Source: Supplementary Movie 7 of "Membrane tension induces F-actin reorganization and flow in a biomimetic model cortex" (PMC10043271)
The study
The authors enclose purified actin and actin-binding proteins, with or without myosin II, in cell-sized liposomes. They let these adhere to surfaces coated with positively charged poly-L-lysine (PLL), and ask how membrane tension and the actin layer affect each other without cellular regulation. There are no living cells.

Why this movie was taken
It is a comparison condition. The liposome contains actin but no myosin, and is described as made "in the absence of Arp2/3, cofilin or gelsolin" (Arp2/3 nucleates branched actin; cofilin and gelsolin sever or cap filaments). The wording does not make clear whether all three are missing. The coverslip carries 10 mg/ml PLL. Three panels show the same field: left, DIC (transmitted light); middle, DHPE, a fluorescent lipid marking the membrane; right, fluorescent actin. The focal plane is not stated. The printed clock (min:s) runs from 00:00 to 08:36 over 83 frames, about 6 s apart if evenly spaced. Scale bars 10 µm.

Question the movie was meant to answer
Without these actin-binding proteins, how do the liposome's shape, membrane and actin distribution change over time on an adhesive surface?

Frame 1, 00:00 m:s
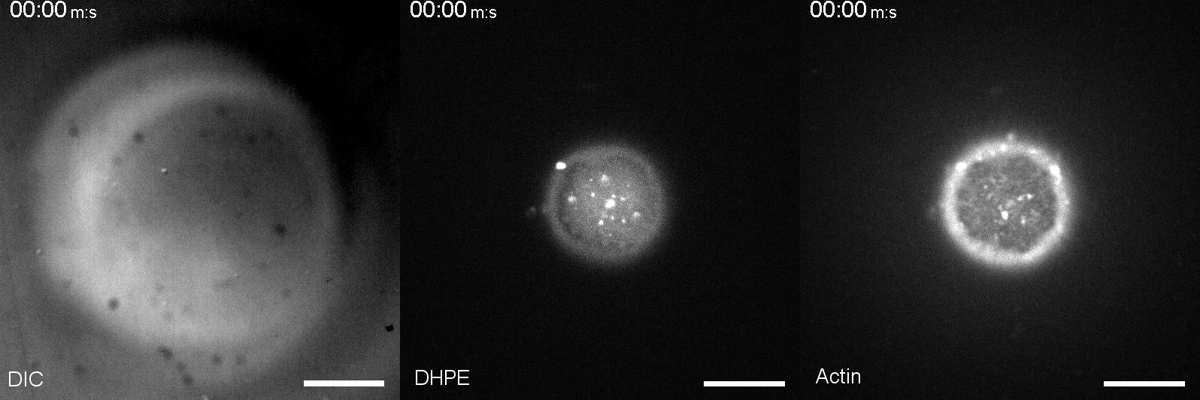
This is a cell-sized lipid vesicle with purified actin inside: a cell cortex reduced to a membrane, labelled with DHPE, and an actin layer. With no myosin II, the actin cannot contract actively. Driving forces must come from adhesion, as positively charged PLL attracts the membrane, and are resisted by membrane tension and the actin layer's stiffness. In general, strong adhesion spreads a vesicle and raises its tension, which can open pores or rupture it. A crosslinked or branched shell may resist or yield to that stretch, depending on its architecture. Here, with Arp2/3, cofilin or gelsolin left out, the test is how the actin responds.

The liposome already seems to be attached. DHPE marks a round disc about 15 µm wide, whereas DIC suggests a body more than twice as wide, so the disc is probably the adhesive footprint, seen near the coverslip; the unstated focal plane leaves this open. Actin is concentrated in a nearly continuous band around the disc's edge, with a dimmer, speckled interior, while the membrane signal is more even. The band could be cortex displaced outward by contact, or the shell curving up from the glass. Bright lipid puncta, some near actin spots, may be small vesicles or membrane folds. Nothing in this frame shows rupture.

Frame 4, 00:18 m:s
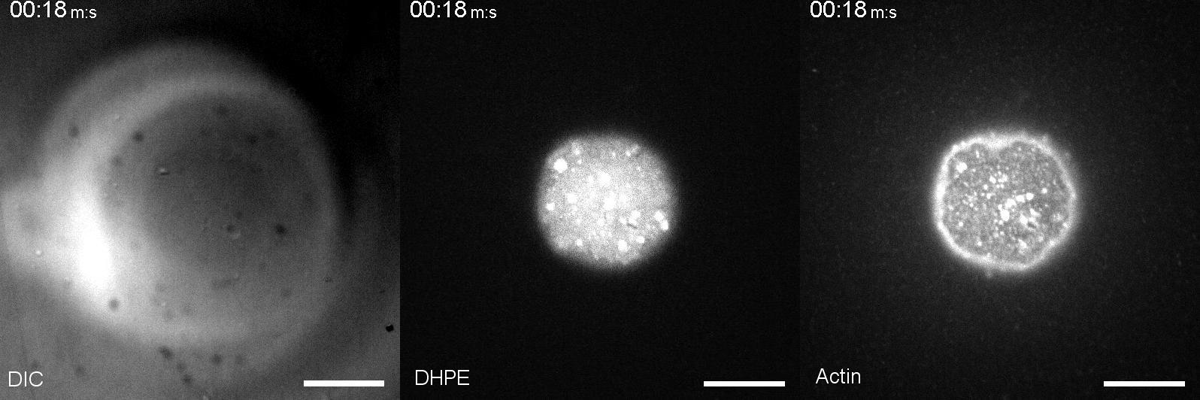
The liposome's contact disc spreads in a quick burst and then stalls. DHPE shows it widening from about 15 to 16.5 µm, almost all within the first 6 s, probably as PLL draws more membrane onto the glass. The actin band widens with it, then thins and takes on a wavy, angular outline, so the actin layer seems to be deformed unevenly; there is no myosin to pull it.

The membrane signal doubles only after spreading slows, at 12 and 18 s. Simple stretching would dilute DHPE. Because actin inside the disc brightens by about a third over the same frames, both layers have probably come closer to the glass or into focus; lipid added from folds or attached vesicles could contribute. One rim punctum draws out into a tail before rounding up, as deformable membrane would.

A first small compartment forms inside the contact: a dark slit in DHPE within an actin ring at 12 s, matched by a round body in DIC at 18 s. This is probably fluid trapped under the membrane rather than a pore, though an internal vesicle could look similar. DIC also shows a new lobe beside the main body, either a bulge or a neighbouring liposome, but no collapse.

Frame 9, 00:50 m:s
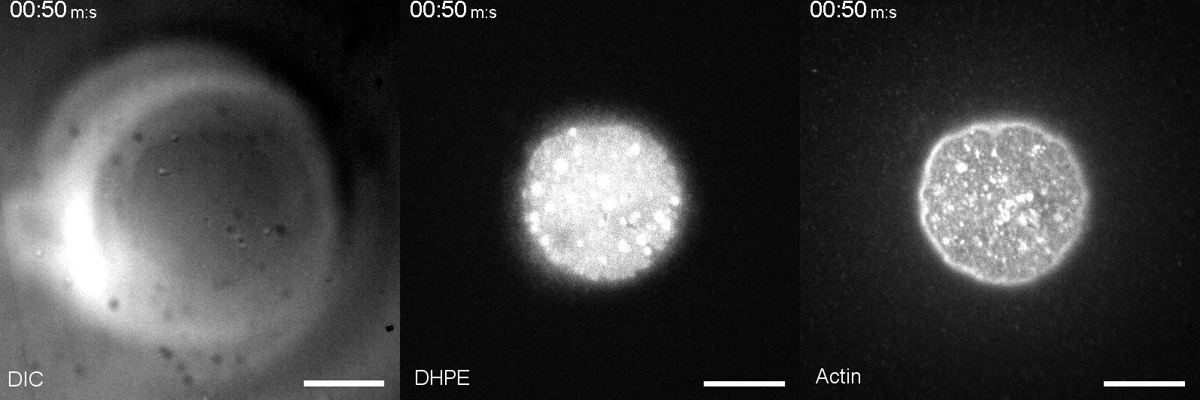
The liposome has resumed spreading, so the earlier stall was only a pause. Its contact disc widens steadily from about 16.5 to 20 µm, over 40% more area, while the DIC outline of the body barely changes. PLL is probably still drawing membrane onto the glass at the margin, flattening the underside of a much larger vesicle.

The actin band travels outward with this edge, becoming thinner and rounder, with a few scallops remaining on one side. Without myosin, the likely cause is adhesion pulling the wavy rim taut as its perimeter lengthens. Interior actin clusters keep their places, shifting by little more than a tenth of a micrometre, so actin already at the contact stays put while new area is added around it.

Bright lipid puncta appear along the advancing rim, perhaps excess membrane trapped as folds or small vesicles. The compartment first seen as a DHPE slit persists, and by 00:31 further round DIC bodies lie close to it, so pockets are being left behind as the contact grows. A faint slit near the centre is harder to identify; none widens like a rupturing pore.

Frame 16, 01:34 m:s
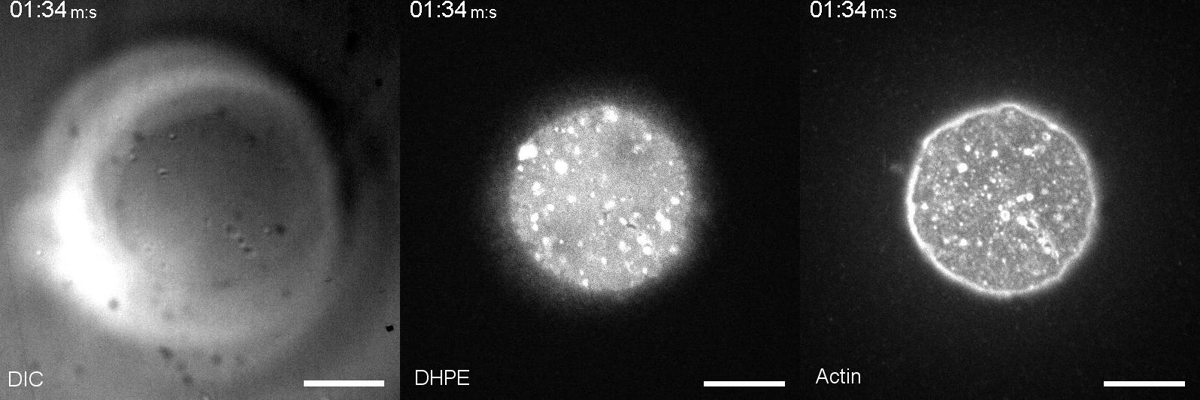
The liposome keeps spreading by adding contact area at its margin, not by stretching the area already attached. Its disc widens fairly steadily from about 20 to 23 µm, roughly a third more area, while lipid and actin puncta inside keep their positions to within about 0.2 µm and several that lay near the rim at 00:50 are left behind as it advances. This strengthens the idea that PLL pins material where it first touches.

DHPE dims across the disc, with two darker patches. Because the puncta do not move apart, uniform stretching of the whole layer is unlikely; bleaching, loss of out-of-focus light or lipid flowing past pinned sites could explain it.

The actin band stays continuous and loses most of its scallops. A local peak forms by 01:03 beside a lipid punctum and is blunter by 01:34, as if the edge had snagged and then been pulled smoother. A large rim punctum, first seen at 00:56, enlarges, probably storing excess membrane.

The first compartment has become a row: by 01:09 DIC shows round bodies side by side, reaching from it toward the rim, beside bright actin and dark DHPE slits. They stay small, and nothing here shows rupture.

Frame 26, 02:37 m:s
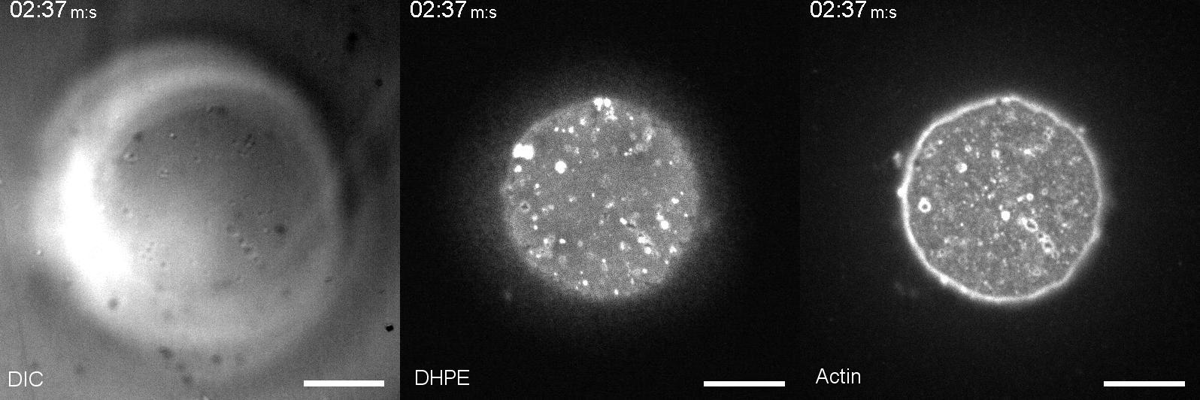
The liposome is still spreading, but much more slowly: its contact disc widens from about 23 to 24.5 µm in a minute, roughly 15% more area, against a third in the previous 44 s. Adhesion is probably approaching balance with rising membrane tension and resistance from the actin-lined edge, although depletion of easily recruited membrane would also slow it.

The actin band remains continuous and follows the edge. At one side, an actin spot just inside the rim is left behind as the edge advances. DHPE already forms a ring with a dark centre around it at 01:47-01:53, while the actin is still a solid spot; a dark hole is clear in the actin by 02:18. The advancing contact has probably enclosed a small unattached pocket lined by membrane and actin, which then swelled; a trapped vesicle would look similar.

DHPE dims further, and many small puncta become faint rings while the large ones persist. Because the rings stay in place, some puncta are probably small pockets that are opening, rather than folds dissolving into the sheet. Actin spots appear intermittently just outside the rim, perhaps in small buds or as leakage. The row of older pockets does not widen much.

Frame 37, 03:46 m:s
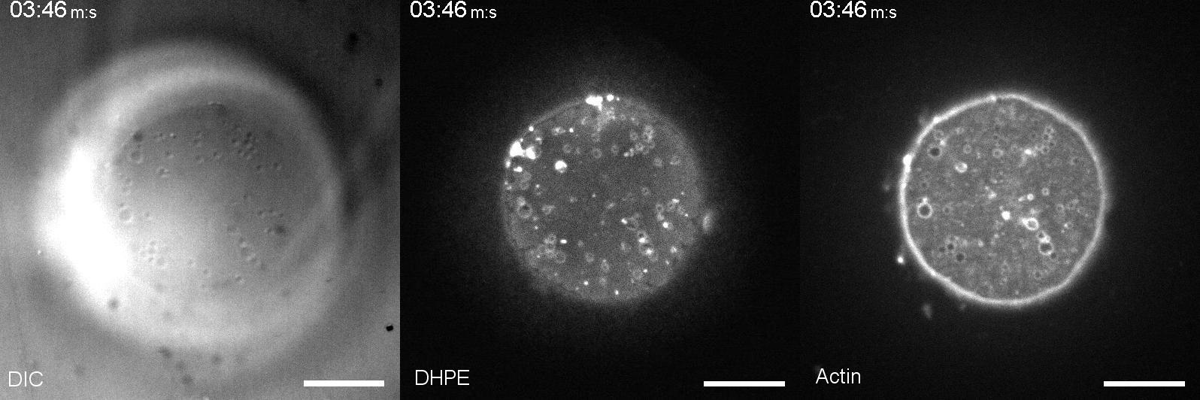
The liposome has almost stopped spreading, gaining only about 4% contact area in 69 s, so adhesion is now nearly balanced by tension and resistance at the actin-lined edge. Its activity has shifted to small compartments in the contact zone.

Near one rim cluster, a pocket opens by 02:50 as an actin-lined hole with a DHPE ring and a round body in DIC. It swells steadily, the DIC body reaching about 3 µm by 03:34, and then collapses within one or two frames: the actin hole has filled by 03:34, and the DHPE ring and DIC body are gone by 03:40. A slow filling followed by sudden loss suggests a fluid pocket that burst, either into the lumen or outward past the nearby edge. The apparent order of the three signals may only reflect channels recorded one after another.

Elsewhere, many lipid puncta round into rings matched by small DIC circles, several of them dark in actin. Fluid trapped beneath the membrane is likely, though internal vesicles are possible.

Lipid and actin fragments outside the rim suggest buds or shed membrane, while the actin band remains unbroken.

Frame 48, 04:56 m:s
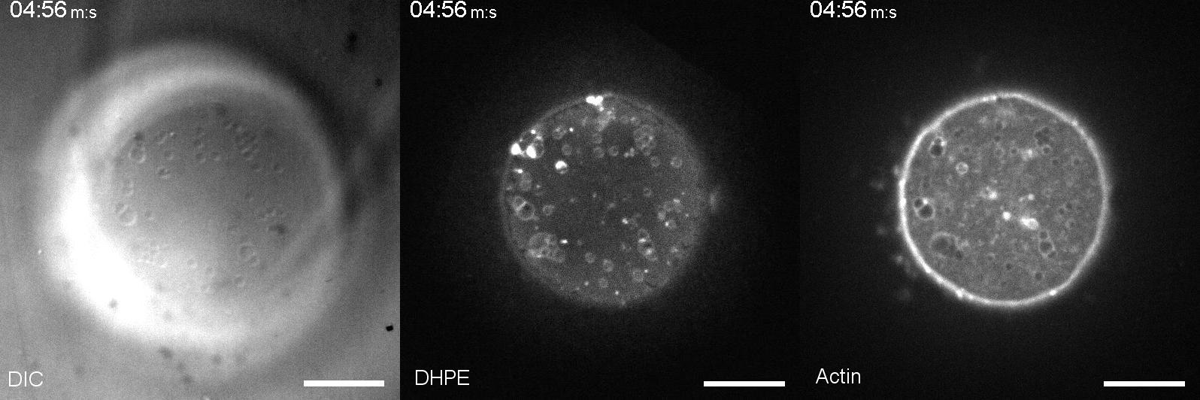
The liposome has essentially stopped spreading: its contact disc stays about 25 µm wide, so adhesion appears close to balanced, and the actin band remains unbroken without tightening. The remaining change is growth and crowding of the small compartments at the contact.

Near the rim, neighbouring DHPE rings crowd into larger composites. Beside one cluster of small actin-dark holes, an actin arc appears by 04:43 and rounds into an oval ring about 3 µm across by 04:56. The interior of this ring is slightly darker than the surrounding actin, and the older holes stay separate along its edge, so a new actin-lined pocket is probably inflating next to them rather than the cluster fusing. It resembles the pocket that swelled and vanished earlier. The cluster's DIC circles meanwhile lose their crisp outlines.

Another pocket loses much of its bright actin lining but stays dark inside, so the lining is not needed to keep a pocket in place. A lipid bud at the opposite rim brightens and dims repeatedly, most strongly at 04:12, beside a slight notch in the actin band; it may be a mobile bud passing through focus.

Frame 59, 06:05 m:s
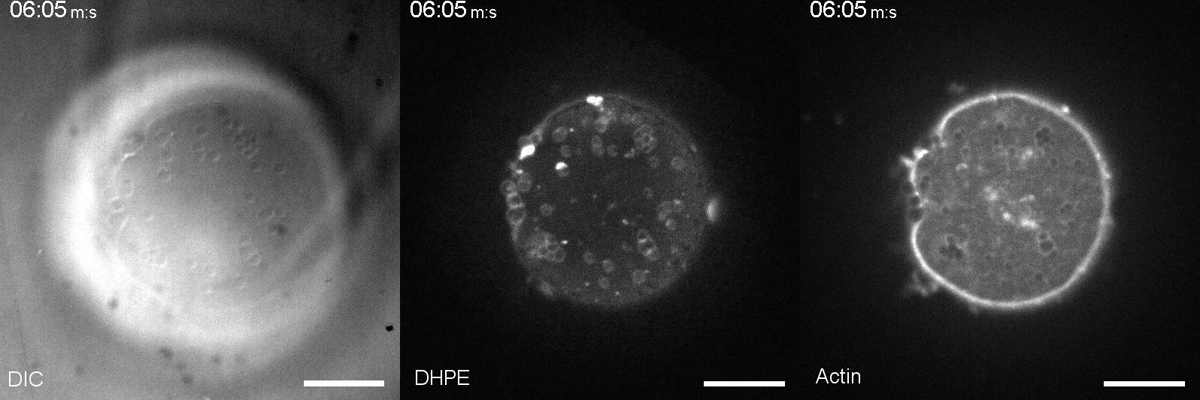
The liposome's contact edge gives way on one side: the actin band, continuous until now, breaks beside the rim pockets. At 05:08 it has a gap at the large pocket nearest the edge, with its ends curving inward. The inflating oval pocket farther along that side, dark inside at 05:02, collapses by the same frame and leaves only its neighbouring small holes, so the two failures may be linked by a shared release of tension or fluid. From 05:15 a second notch cuts in beside a bright lipid cluster, and by 05:21 the round DIC body there has given way to a sharp curved edge, so this pocket probably opened to the outside.

The actin margin lies about 1 µm farther in by 05:21 and about 1.5 µm in by 06:05. DHPE keeps a chain of rings along the indented side, matched by small DIC circles, so several pockets stay intact while the actin edge withdraws past them. Adhesion interrupted by pockets would make this side easy to peel. Without myosin, membrane tension or elastic recoil of the actin is the likely pull.

The rest of the contact keeps its outline, so this is not wholesale rupture. Actin tufts just outside the rim suggest buds or leakage.

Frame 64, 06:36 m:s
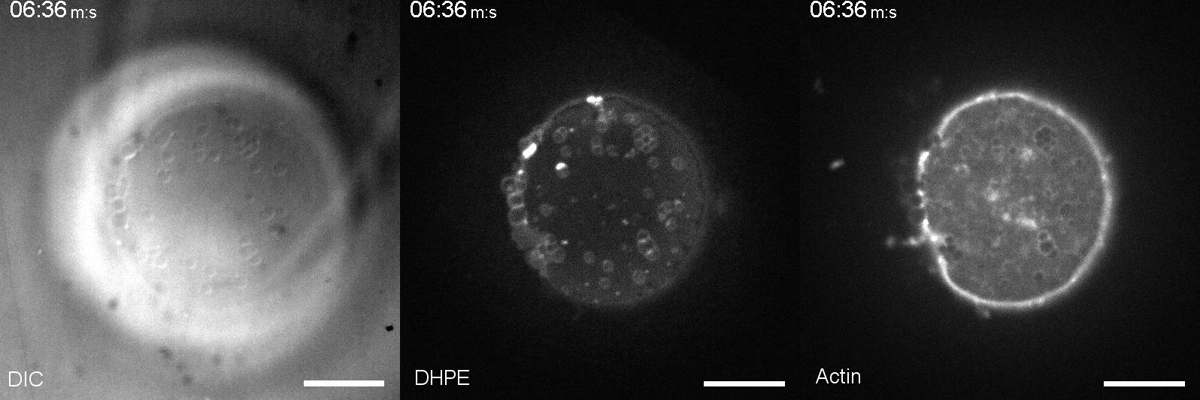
The liposome's damaged edge yields further, in two stages. Between 06:05 and 06:24 the short stretch of actin between the earlier gaps recedes by about another micrometre. The rounded lobe just beyond the lower gap holds until 06:24; by 06:30 it has flattened inward, and by 06:36 the band there lies about 2 µm farther in and meets the cluster of actin-dark compartments, part of which now lies at the edge. The halt, then a sudden step, suggests that the edge recedes when a pinning site fails. Membrane tension or elastic recoil of the actin probably supplies the pull.

The membrane does not fully follow. DHPE rings and a dim patch remain where actin has withdrawn, and DIC shows the chain of compartments extending along this side. Local separation of the actin layer from adhered membrane is likely, though a new fluid pocket could look similar. Actin left between the dark compartments forms beads, and a tuft reaches outward from the newly indented site, perhaps a tether or leakage.

The opposite rim keeps its shape, so the retreat remains local. The lipid bud there, bright at 06:05, is gone by 06:11, probably by moving out of focus.

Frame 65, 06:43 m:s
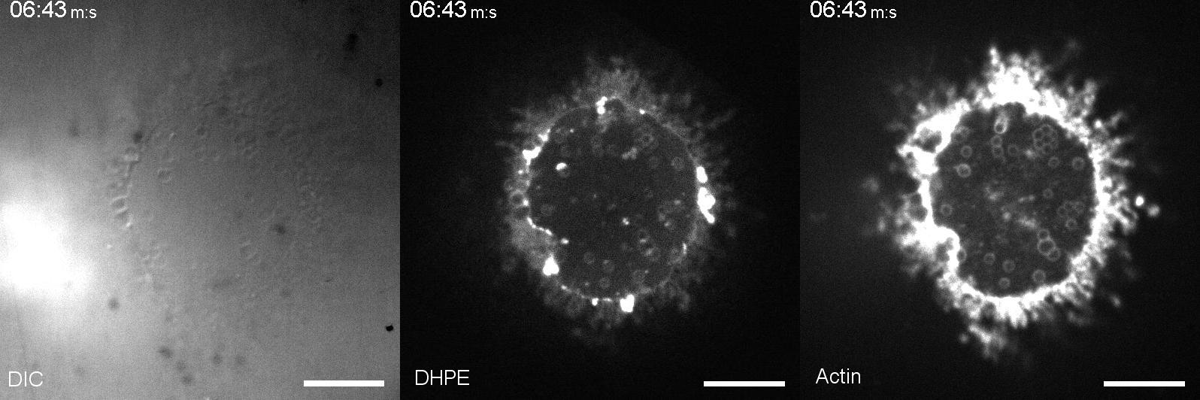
The liposome ruptures within a single 7 s frame interval, after nearly three minutes of almost no spreading, so its balance was only metastable. In other vesicles held at constant tension, rupture likewise comes after a random wait (PMC9040846). The tall DIC body is gone, while DHPE and actin suddenly form a feathery fringe around the whole contact, about 37 µm across and nearly as wide as the former body. Adhesion probably kept the free membrane under tension until a pore opened and ran; the upper membrane and its actin then fell onto the surrounding PLL, which would also bind negatively charged actin, at least loosely. The weakened side is a plausible starting point, but the opening itself is not resolved. A refractile mass without fluorescence, blurred in DIC, appears beside that side.

The adhered patch survives, with its inner outline and central actin clusters largely in place, as expected if PLL pins it. DHPE gathers in bright clumps along the old margin, a large one where the lipid bud sat, probably crumpled membrane. Actin signal inside the patch falls by about half as lumenal actin is lost, and many compartments now show bright actin rims: the loss may have unmasked their coats, or spilled actin bound them.

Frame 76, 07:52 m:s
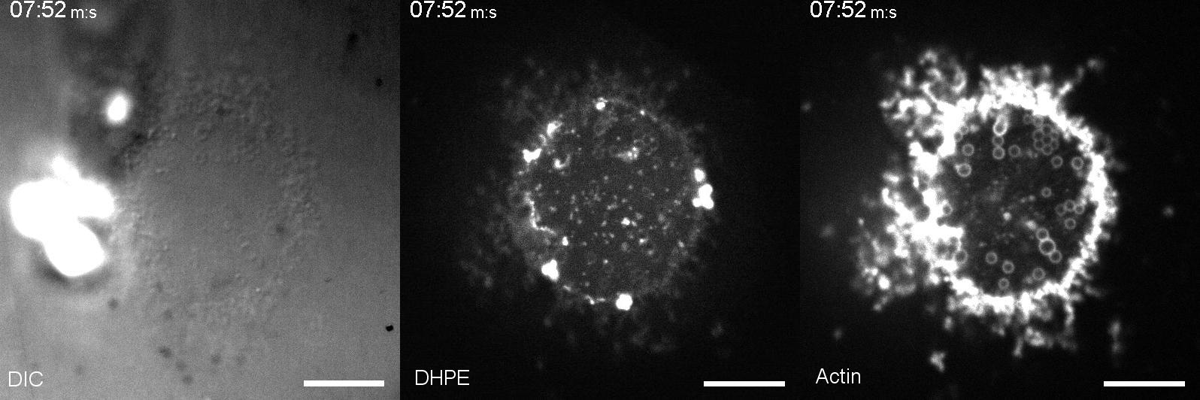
The liposome does not reseal; over 69 s its remnants slowly rearrange. The released actin loosens first and most beside the earlier break, where by 06:55 a coarse mesh extends outward, covering the old indentation. It then thins into clumps and strands that shift between frames, while the opposite fringe becomes sparser. Much of this fringe seems only partly anchored, so thermal motion or flow can move it. The refractile mass beside this side settles into focus in DIC and could also disturb it. From 06:55, DHPE and actin in the fringe decline together, by roughly a quarter and a fifth, as expected if pieces detach.

Within the pinned patch the membrane is not static. DHPE between the compartments brightens by about a third, reversing its long decline, and small lipid puncta multiply, mostly near the centre where no compartments lay. Bleaching cannot explain this; lipid probably spreads in from the collapsed membrane or the released membrane settles onto the patch, and the puncta may be small vesicles. The DHPE rings become fainter against this background, whereas actin rings keep their positions and stay clear, so actin probably remains bound around the compartments. Lipid clumps at the old margin also reshape, branching by 07:21 and then becoming more compact, as loose folded membrane could.

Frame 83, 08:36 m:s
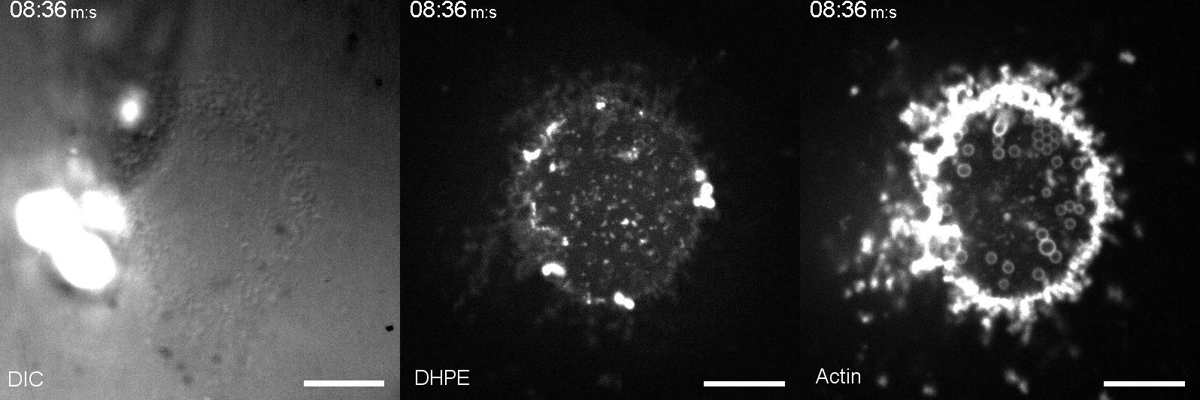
The ruptured liposome keeps shedding or folding its loose outer remnants, while the layer stuck to the glass stays almost fixed. The actin mesh beside the former break shortens and thins: its upper part curls into loops by 08:11 and lies closer to the rim by 08:36, while the lower part breaks into separate clumps. Stray actin fragments beyond the fringe, conspicuous from 08:17, favour detachment, though some strands have probably collapsed onto the rim. Without myosin, this is more likely flow, thermal motion and elastic relaxation than active contraction.

Inside the patch, the actin rings hold the same arrangement, supporting pinning to the PLL-bound layer and showing no obvious actin disassembly over 44 s. From 08:24 a wavy actin strand hangs inward from the rim opposite the break, probably a loose piece above the patch. The central lipid puncta remain and DHPE in the patch no longer brightens, so the inflow of membrane seems to be over. Lipid clumps at the old margin elongate or divide, so this membrane remains mobile, but nothing reseals. The stable end state is an adhered membrane patch with an actin border, not a recovered vesicle.

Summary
This liposome is a membrane with an actin layer and no motor, so adhesion to PLL drives spreading while membrane tension and actin resist it. Its probable contact disc widened from about 15 µm at 00:00 to 23 µm by 01:34, then slowed to about 25 µm by 03:46 and barely grew afterwards. Interior puncta stayed in place as the edge passed, so the contact grew mainly by adding new area at its margin. A nearly continuous actin band followed that edge, becoming thinner and smoother. Small compartments, probably trapped fluid or vesicles, appeared in the contact from 00:12-00:18 and multiplied. Some swelled to about 3 µm and suddenly collapsed (by 03:40 and 05:08).

At 05:08 the actin band broke beside compartments on one side, and by 06:36 it had retreated there in steps. At 06:43 the liposome ruptured within one frame interval, probably because tension exceeded what the membrane could bear. Its released membrane and actin formed a fringe around the contact. Through 08:36 the fringe loosened and partly disappeared, while the adhered patch and its actin rings persisted without resealing; lipid in the patch brightened and new puncta appeared there.

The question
The movie answers the question partly. In this condition the liposome spreads, slows, fails locally and ruptures (00:00, 01:34, 03:46, 05:08 and 06:43). Actin stays concentrated at the contact edge until one side breaks; afterwards it forms a bright, ragged border (08:36). DHPE changes from a fairly even disc with puncta to one with many rings, then to a patch with clumps at its margin.

The movie cannot show that missing actin-binding proteins caused the rupture. It follows one liposome, and which proteins were absent is unclear. A bare liposome on the same PLL density (Supplementary Movie 1) loses its DIC relief within about two minutes, flattening first; a hole then widens in its upper layer over about a minute. Here the body stays tall until it bursts between frames. That contrast fits an actin layer limiting spreading, but the two liposomes differ in size and starting state. Tension and actin architecture were not measured, and the unstated focal plane leaves the actin in the upper shell unseen.

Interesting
1. Compartments form within the contact. They could be fluid trapped where adhesion is patchy, or internal vesicles. I am confident they are real, since DIC, DHPE and actin often agree, but unsure of their origin. An actomyosin liposome on a lower PLL density (Supplementary Movie 5) shows similar round, actin-dark bodies in DIC, which its description calls blisters, so neither this protein mixture nor 10 mg/ml PLL seems to be required. Different dyes outside and inside the liposome, with interference reflection microscopy, would distinguish the two origins.

2. The actin edge fails beside compartments about 95 s before rupture, in the same frame in which a nearby pocket collapses. They may be weak points, and this damage may predispose the liposome to rupture. The local association is clear, but causation is uncertain from one event. Many liposomes at several PLL densities, with a tension probe and faster imaging, could test whether early damage predicts the timing and site of rupture.

3. Actin rings remain around the compartments after rupture, while their DHPE rings fade and lipid puncta appear elsewhere in the patch. Actin may be held by PLL or by its own network rather than by intact membrane. I am fairly sure the rings persist, less sure what holds them. Photobleaching recovery, an actin-severing treatment after rupture, and a non-PLL adhesive surface would help.

